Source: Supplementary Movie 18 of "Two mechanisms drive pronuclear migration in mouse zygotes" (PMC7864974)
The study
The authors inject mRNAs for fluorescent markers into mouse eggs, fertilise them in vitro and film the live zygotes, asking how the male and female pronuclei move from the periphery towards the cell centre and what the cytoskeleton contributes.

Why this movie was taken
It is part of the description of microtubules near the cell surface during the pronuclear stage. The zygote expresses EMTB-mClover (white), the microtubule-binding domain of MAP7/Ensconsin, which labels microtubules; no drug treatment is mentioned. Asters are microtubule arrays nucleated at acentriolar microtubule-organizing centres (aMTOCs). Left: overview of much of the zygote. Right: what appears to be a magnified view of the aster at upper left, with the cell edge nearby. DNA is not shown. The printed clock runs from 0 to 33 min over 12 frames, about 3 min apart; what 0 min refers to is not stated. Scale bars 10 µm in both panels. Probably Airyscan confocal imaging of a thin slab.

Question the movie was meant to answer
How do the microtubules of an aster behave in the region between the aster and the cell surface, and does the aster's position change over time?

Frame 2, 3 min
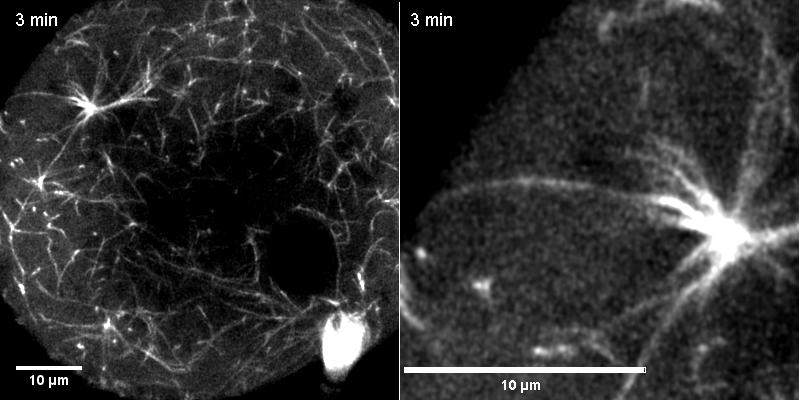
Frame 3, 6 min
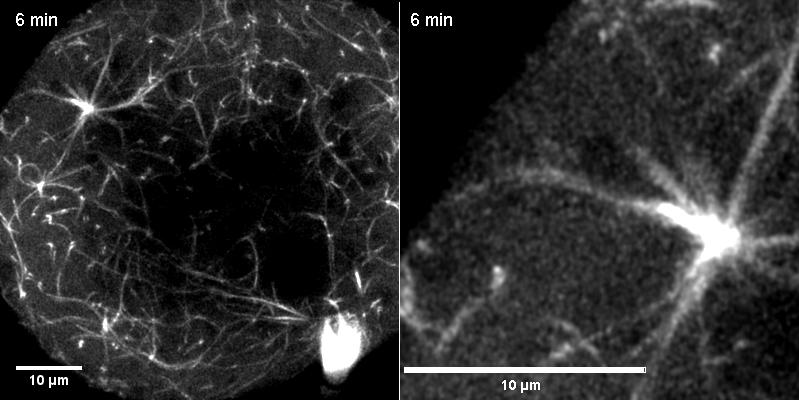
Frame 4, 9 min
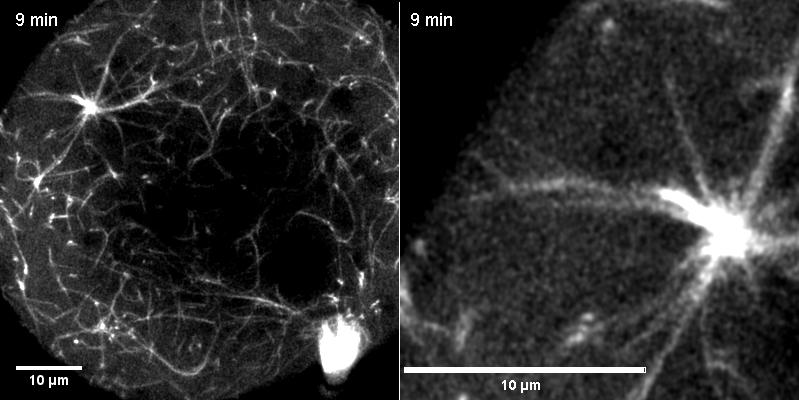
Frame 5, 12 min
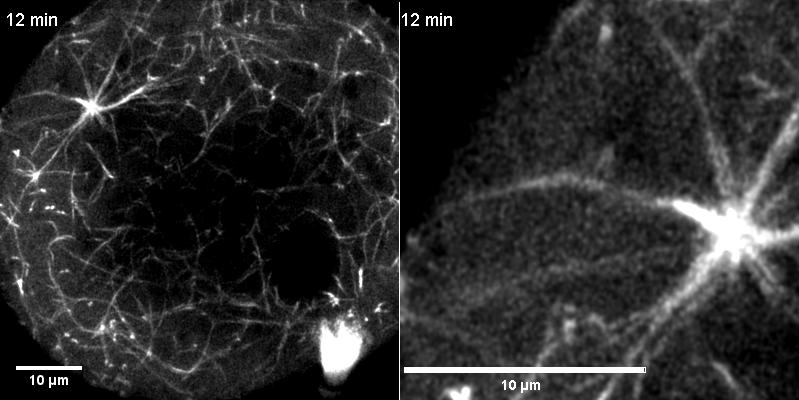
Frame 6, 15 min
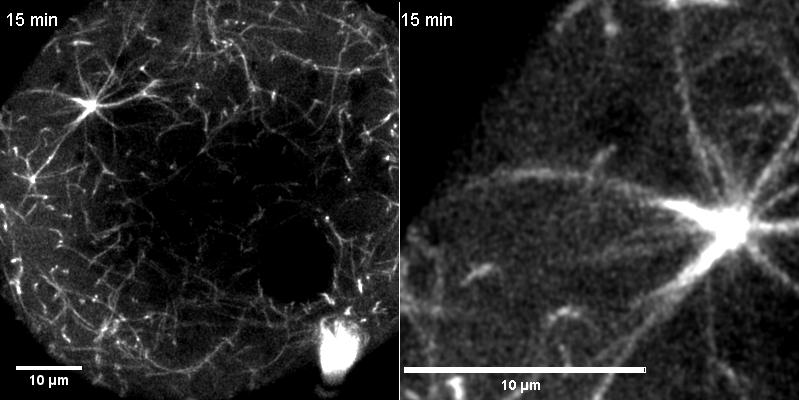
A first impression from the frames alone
The outer end of the bright bundle stays nearly fixed while the aster core moves inward. Seen: the blunt outer end of the bright segment moves only about 0.5 µm along the inward axis between 3 and 30 min by eye, although it also swings sideways. The core retreats by about 1.5-1.8 µm over the same period, and the segment lengthens from about 3 to about 4.5 µm. The added length therefore roughly matches the core's displacement. By 24-30 min the end diverges from the long arm and stops well short of the surface. Inference: the core may be moving away from a bundle held in the cytoplasm, by growth at the core, sliding within the bundle, or a push that does not need cortical contact. Resistance from cytoplasm, organelles or an actin meshwork could act as the anchor. The earlier notes treated this segment only as part of a strut to the cortex. A tip that happens to grow outward at the speed the core retreats, or tilting in the slab, would look the same.

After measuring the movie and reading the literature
Microtubule bundle end pauses while aster retreats
In one fertilised mouse egg, the outer end of one short microtubule bundle made little net movement for about 9 minutes while the aster's centre moved 1.4 µm inward, but over the half hour that end also moved inward, so the movie does not show that the bundle is anchored.

What is missing first: no lattice mark, plus-end marker, z-stack or ablation exists, so anchoring, sliding and tip growth cannot be separated. Everything below concerns 1 bundle in 1 aster of 1 zygote.

The aster drifts inward. On its outward side a short bright bundle leaves the core, and a dim arm continues to the surface. The first reader reported that the bundle's outer end stayed put while the core retreated.

The core movement is real: 1.76 µm from 3 to 30 min. The end is not fixed over that time: it moves 0.94-1.10 µm, or 0.86-0.98 µm in a repeat without hand guesses. From 0 to 33 min it moves 3.0-3.2 µm against 2.41 µm for the core, though identity in the last frame is doubtful. Length falls as well as rises. Tip/core slopes run from 0.35 to 0.84; simulated fixed ends stay below about 0.4 and co-moving ends above about 0.6. With the steepest-fall tip in the reader's own window the data fit a fixed end (slope 0.35; gap trend p=0.010), but the other definition (p=0.097) and the full movie (p=0.18-0.35) do not support it.

One stretch stands out. From 15 to 24 min the end's net shift is 0.01-0.17 µm (guess-free 0.08-0.39), with a range inside the window of 0.15-0.53 µm, while the core moves 1.44 µm. Shuffling rarely reproduces this (p 0.001-0.03), and 0 of 2 neighbouring sectors paused. The segment was chosen after the fact, and four frames carry the result.

The bundle does leave the line of the long arm and ends far from the surface. Several fingers are visible at 3 and 30 min, and rays in neighbouring sectors come and go, so filament exchange is plausible. Tilt in a 3 µm slab is another possibility.

Movie 17 is the only other informative movie, and its bundle (1 of 1) lengthens with the outer end at the cell edge. That is the cortical pushing case in the paper. No second end held short of the surface was found.

The paper reports asters moving inward as their microtubules grow against the cortex; Supplementary Fig. 9h could not be opened. Bulk cytoplasmic force and short-range aster pushing are established ideas.

Conclusion: seen, one transient pause; not seen, a lasting fixed end; untested, its cause. Ordinary bundle variation is the likeliest explanation, by inference.

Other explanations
1. Bundle transiently held in cytoplasm, with core-side growth, sliding or bulk resistance (about 12%). For: the 15-24 min pause. Against: the tip later moves, no second example. Needed tests (lattice mark, ablation, cytoplasm tracking) cannot be run here.
2. Tip grows outward at about the retreat speed, 0.16 µm/min (about 10%). Needs EB3 and seconds-scale imaging; not separable here.
3. Tilt, focus or projection in a 3 µm slab (Methods: 1-1.5 µm steps) (about 10%). For: 1.1 µm swing and fewer saturated pixels from 18 min. Needs the z-stack, not available.
4. Dynein pulls the aster inward and the rear bundle lags by drag (about 3% as sole cause). The paper shows dynein is needed for aMTOC movement; not tested here.

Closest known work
Nearest opened: PMC7864974 (source; passages, Figs 7, 8, 10): same aster moving inward with microtubules growing against the cortex. What is left as new: only a 9-min pause of 1 segment's end short of the cortex.
PMC10911390 (passages opened): Drosophila explant asters move by an effective microtubule-dependent pushing force over short distances, supported by ablation; centrosomal, no still bundle end in the passages.
PMC7031414 (passages opened): review of forces in bulk cytoplasm; leaves open whether polymers take support on elastic elements. Idea known.
PMC7072840 (passages opened): review of pulling models and pushing against the cortex.
PMC7759381 (abstract only): Xenopus asters co-move with organelles and F-actin.
PMC5414183 (abstract only): microtubules push the Drosophila oocyte nucleus.

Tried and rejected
Whole-frame registration gave near-zero drift, but the overview has fixed crop borders, and the bright structure at lower right moves about 1.6 µm left and 2.3 µm down; the local cell edge was used instead. Circle fits were unstable (radius 208-227 px). The first drift script failed. Threshold 110 ran along the dim arm and was dropped. Guess-free T180-200 values at 27-30 min are void because the segment detaches from the core. No independent cytoplasmic landmark was tracked. Movies 14, 16 and 19 could not test it.

